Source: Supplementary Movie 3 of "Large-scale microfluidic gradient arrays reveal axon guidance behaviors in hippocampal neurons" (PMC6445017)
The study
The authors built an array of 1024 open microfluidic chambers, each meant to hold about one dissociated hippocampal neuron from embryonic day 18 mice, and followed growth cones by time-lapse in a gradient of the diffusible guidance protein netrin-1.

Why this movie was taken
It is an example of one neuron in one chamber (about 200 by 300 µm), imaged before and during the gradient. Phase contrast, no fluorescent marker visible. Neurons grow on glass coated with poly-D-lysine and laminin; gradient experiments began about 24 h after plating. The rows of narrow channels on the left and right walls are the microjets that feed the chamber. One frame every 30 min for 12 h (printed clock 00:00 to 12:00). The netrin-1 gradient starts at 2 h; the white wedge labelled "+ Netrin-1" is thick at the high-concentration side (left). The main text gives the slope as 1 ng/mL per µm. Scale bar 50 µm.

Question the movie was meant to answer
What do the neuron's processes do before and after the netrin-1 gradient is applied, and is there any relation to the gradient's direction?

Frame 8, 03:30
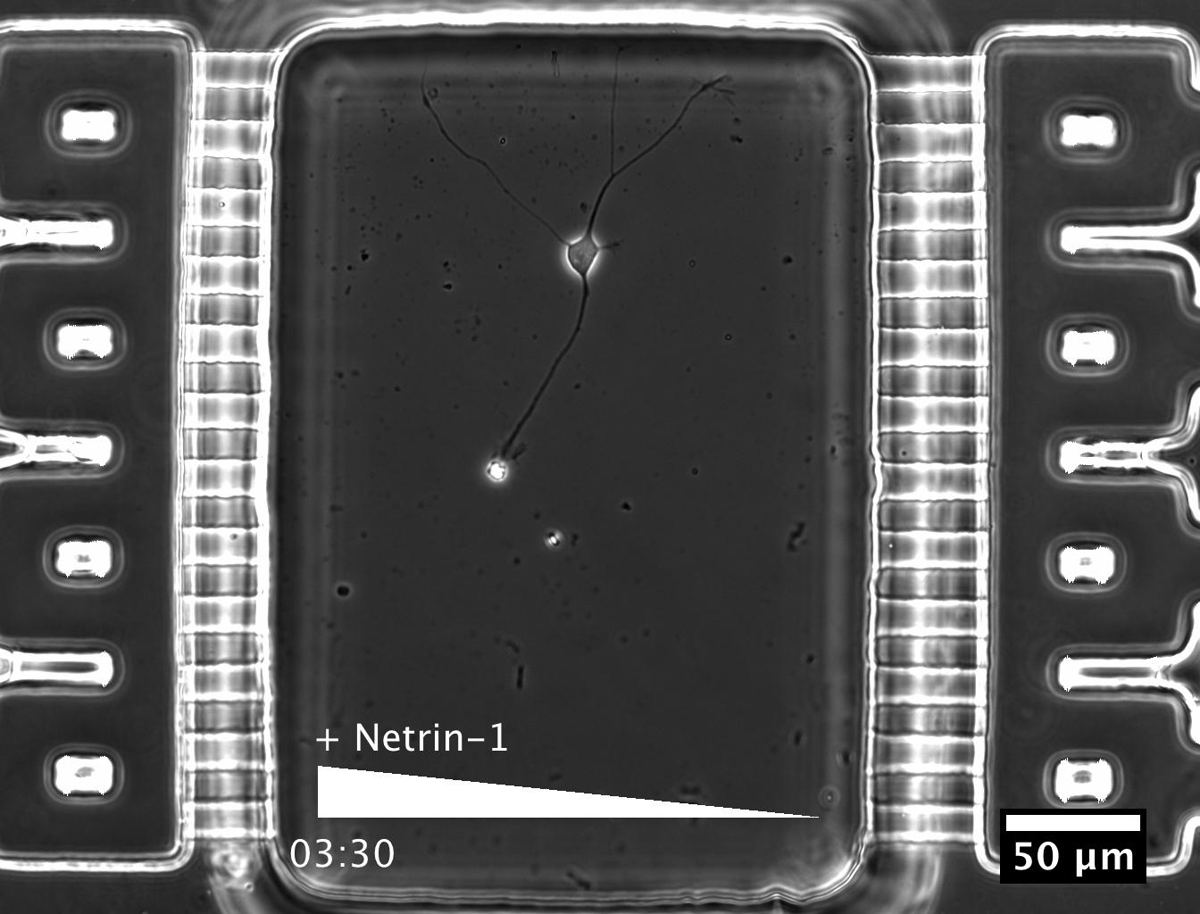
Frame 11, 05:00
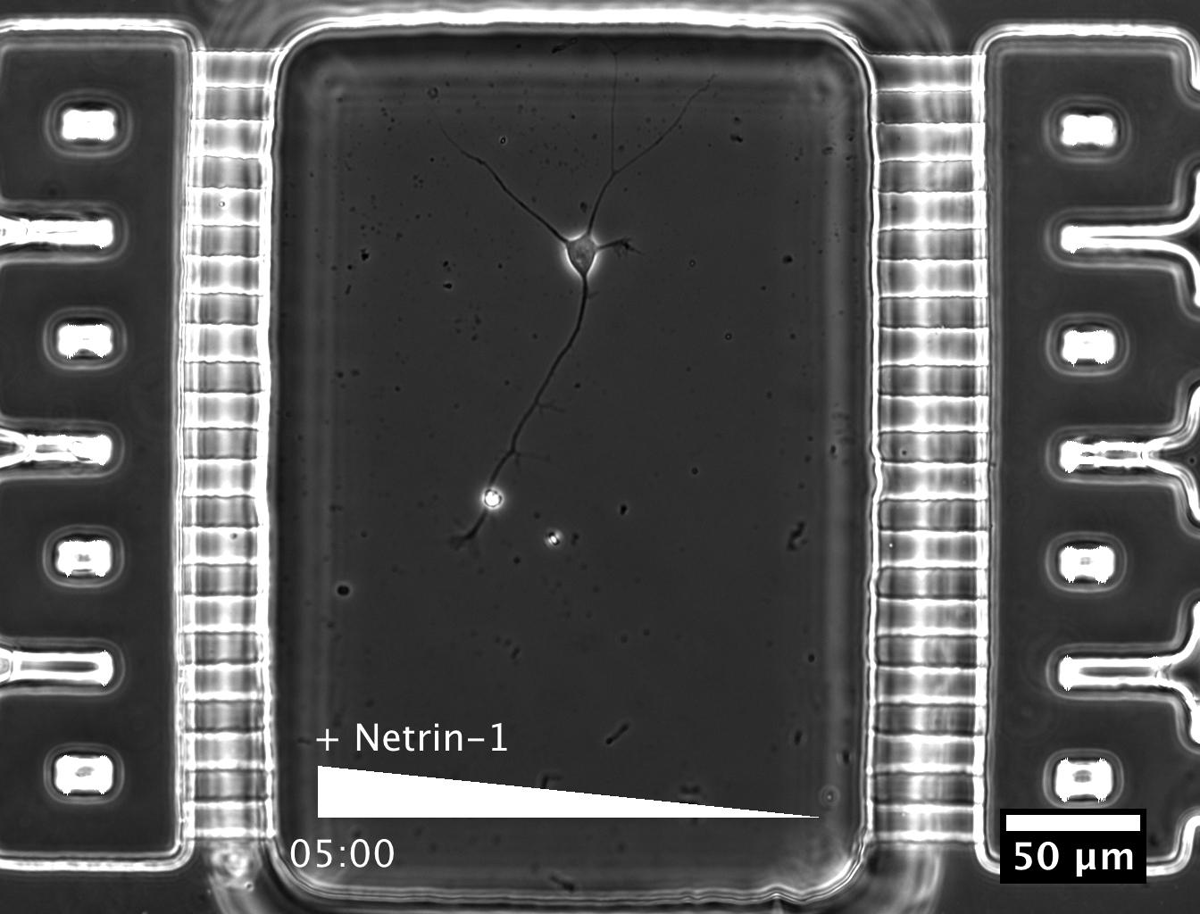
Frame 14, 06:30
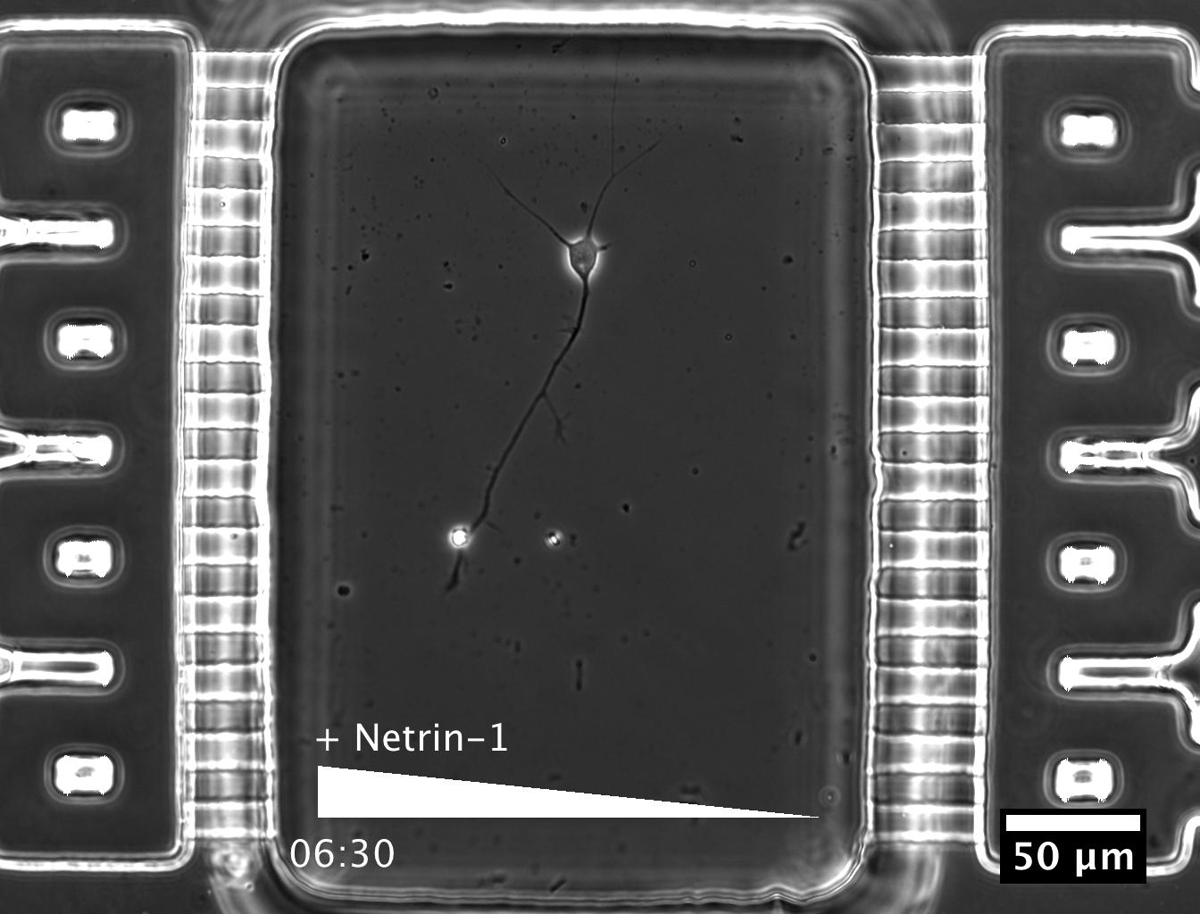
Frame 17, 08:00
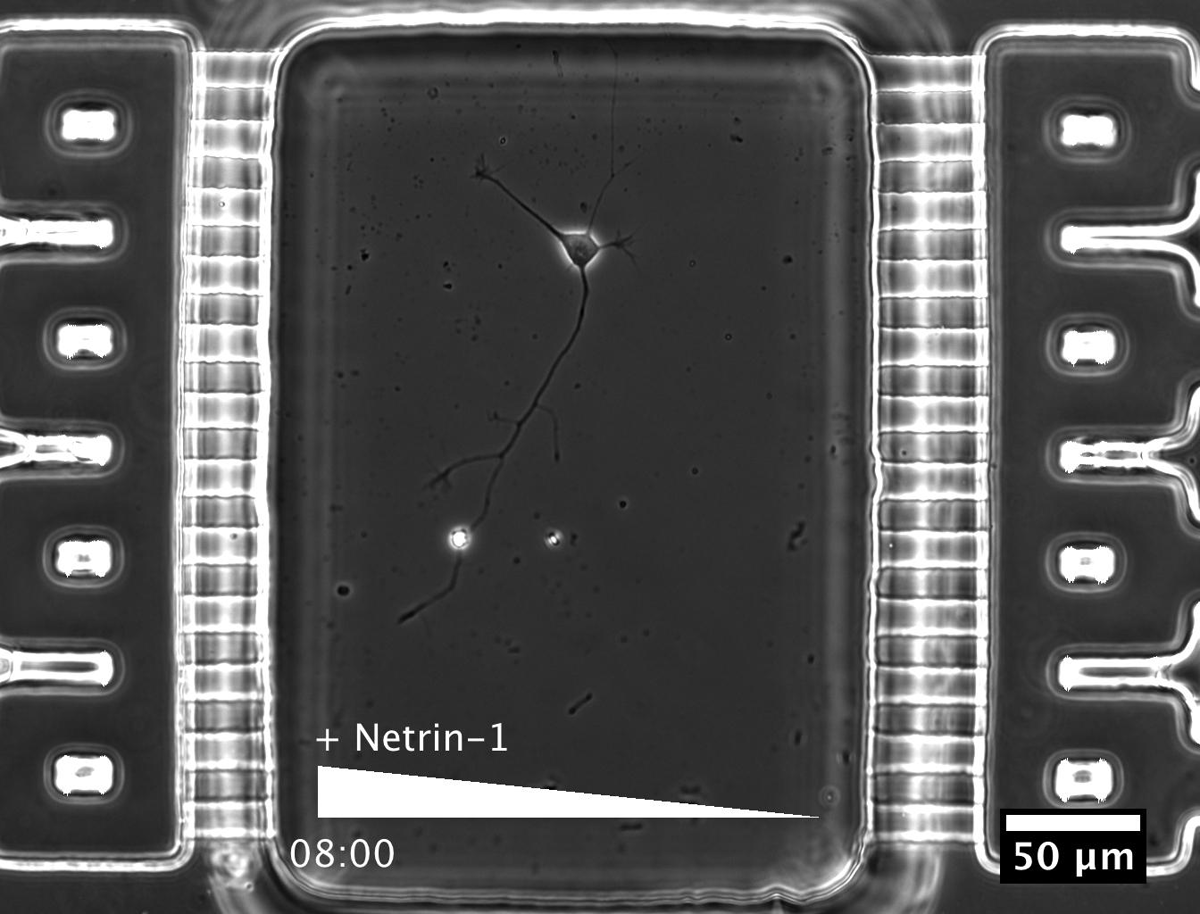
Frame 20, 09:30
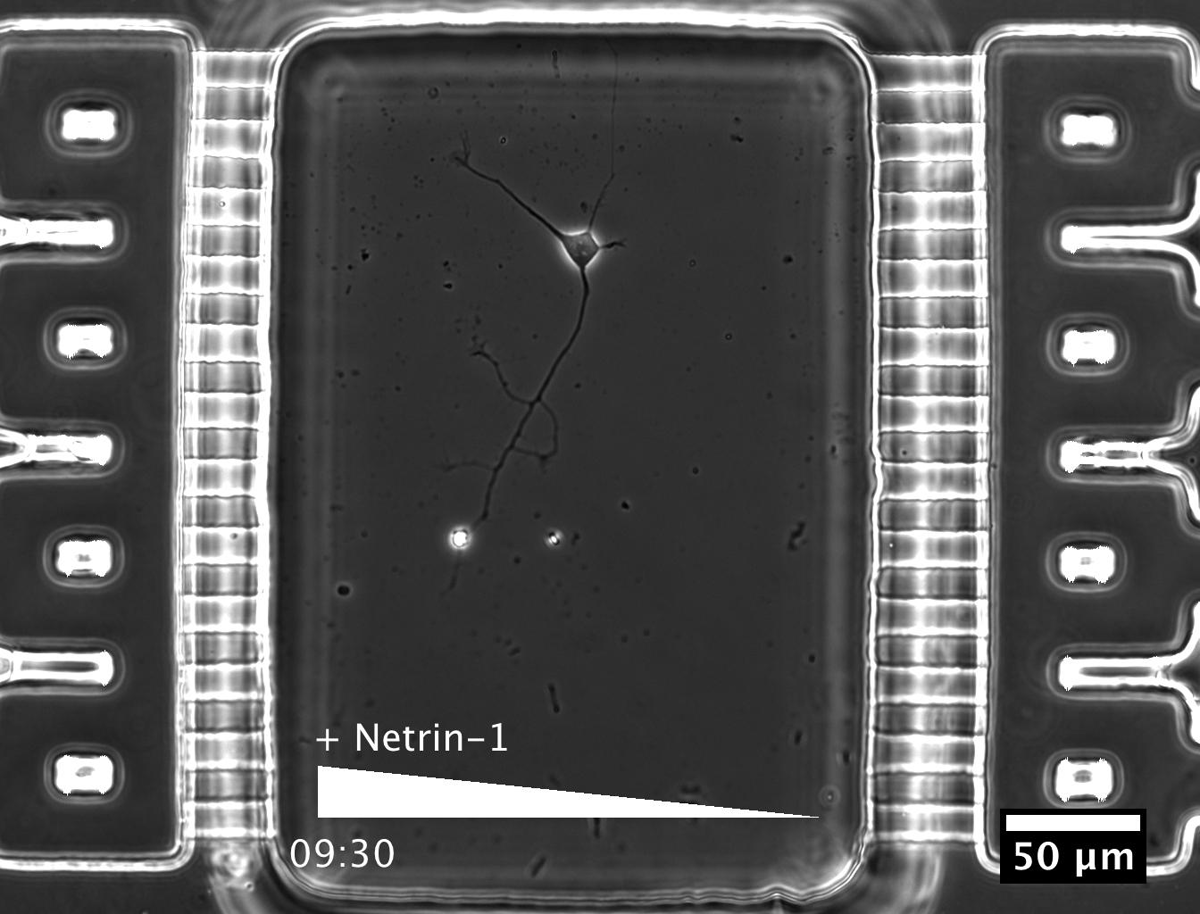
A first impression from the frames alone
The lower branch point forms at the spot where the bright body used to rest, hours after the body was carried away. Seen: the round body stays in one place until the growth cone reaches it at 03:30, and is displaced about 30 µm down by 06:30. The lower branch appears at 07:30-08:00. From about 08:30 to 12:00 its branch point lies within a few micrometres of the body's original site, by eye against fixed marks in the chamber. The notes credit this branch to netrin-1/DCC or an actin wave and do not consider this landmark. Inference: the site could hold a residue or adhesion footprint from the body, or the growth cone could have left a branch-prone shaft segment where it stalled on contact. From other work, axon branches can arise where growth cones earlier paused. Either would set branch position without netrin-1, leaving netrin-1 at most to choose the side. Caution: the shaft had to pass this site, so one match along a shaft of roughly 100 µm could be chance.

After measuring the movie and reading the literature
Branch point slid, then stopped where debris lay
In one neuron, one branch point of five ended within about a micrometre of where a bright round body had lain and stayed for 3.5 hours, but it appeared about 9 µm nearer the cell and moved there, and one event cannot separate this from chance or ordinary anchoring.

What cannot be tested comes first: this is one event, one branch point of five on one axon, and neither of the other two movies shows an axon displacing a body. No adhesion, tension or netrin-free data exist for it. Cause is therefore open.

The first reader proposed that the lower branch formed where a bright round body had rested, hours after the axon carried the body away. Half of this holds. The image is steady to 0.7 px. The body stays put through frame 8, is drawn about 7 µm back toward the soma on contact, then travels outward to rest about 29 µm from its start. From frame 18 to 25 the branch point lies 0.5-1.2 µm from the body's former centre, closer than the reader judged.

But the branch did not form there. At frame 16 the filopodia from which it probably grew leave the shaft 9 µm closer to the soma; at frame 17 the base is 6 µm away; by frame 18 it has reached the site and stops. Between frames 17 and 18 the outer branch stays where it was while its base moves (by eye). A residue that seeds the branch is thus excluded; something that holds a moving base is not.

One preselected random node would fall this close in 3% of draws, any of five in 15%, and within the body's own radius in 60%. Other nodes on this axon also move and then stay fixed, with no body involved. Some results cut against my reading of an attachment: the nearest shaft bend lies 2-6 µm beyond the resting place, and the residue test, spoiled by the shaft's halo, came out nominally different. Some cut the other way: growth-cone steps show no stall at contact, and final nodes are no closer to former growth-cone positions than chance. Yet the branch began level with the growth cone's position at contact, a match noticed afterwards.

The source paper's text and Figure 6 do not discuss branching or this event; other figures were not opened. The parts are known: microdots localise branches, branch points shift with tension unless attached, and netrin-1 promotes filopodial branches in this cell type.

Best reading: an ordinary branch whose base slid and was held on the shaft, with the body's site a chance or general-adhesion match. Adhesive and removable beads in the path, filmed every minute or two with and without netrin-1, would test it.

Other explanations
1. Residue or adhesive footprint of the body held the node (about 12%). FOR: 0.5-1.2 µm match for 3.5 h; protrusions there in fr13-14; further right-hand processes near the node in fr23 and fr25. AGAINST: branch started elsewhere; no residue seen by eye; p=0.15 for five nodes. The residue intensity test gave site mean 50.2 vs control 47.4 and SD 2.6 vs 1.1, nominally different, but the shaft halo and branch fall in the disc, so it is not usable either way.

2. Former growth-cone position left branch-prone shaft (about 18%, for where the branch STARTED). FOR: the fr16 node lies at arc -24 px, the same as the by-eye growth-cone position at contact in fr8 (-24.0), and node r1 lies 1 px from the fr6 position; both noticed afterwards. AGAINST: no stall at contact: growth-cone steps by eye fr6-10 are 44, 39, 36, 25 px; the five final nodes are no closer to growth-cone positions than random (11.2 vs 9.4 px, p=0.75; low power); the final node is 12 px from the nearest position. Movie 1: junctions at bends 7.6 vs 8.3 px, inconclusive (repeated frames, two false bends).

3. Netrin-1 set this position (about 10%). FOR: netrin-1 raises filopodial branching in mouse hippocampal neurons; this branch points to the source. AGAINST: a gradient across the chamber does not single out this point; other branches go right. No netrin-free movie is available.

4. Image drift: rejected.

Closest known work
Nearest: PMC4870857 (opened): a single adhesive poly-lysine microdot acts as an initiation point for axon collaterals, also reported for mouse hippocampal neurons. Same: local surface spot and branch position. Differs: branches START on dots; here the branch starts 9 µm away and no dot is shown.

PMC5478281 (opened, passages): branch point shifts when tension balance breaks unless strongly attached. Same: mobile then static junction. Differs: olfactory axon bundles, mechanics analysed.

PMC8714070 (opened, passages): mouse hippocampal branches from filopodia persist; netrin-1 raises filopodial branching. No branch-point sliding or debris in the passages read.

PMC5645936 (opened, passages): netrin-1 gives collateral branches; cites Szebenyi 1998 on branches at paused growth-cone regions (title only, paper not opened).

Left as new: only the single coincidence of a moved branch base with a former debris site.

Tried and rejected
Drift as cause of the match: rejected. Branch initiation at the site: rejected, node 9 µm proximal in fr16. Growth-cone stall at contact: not seen in by-eye positions at 30 min sampling. Growth-cone positions as general final branch sites: no excess, low power. Residue: not seen by eye; intensity test invalid because of shaft halo. Node stopping exactly at the shaft bend: not supported, bend 6-16 px away. Movie 1 protrusions at bends: inconclusive.

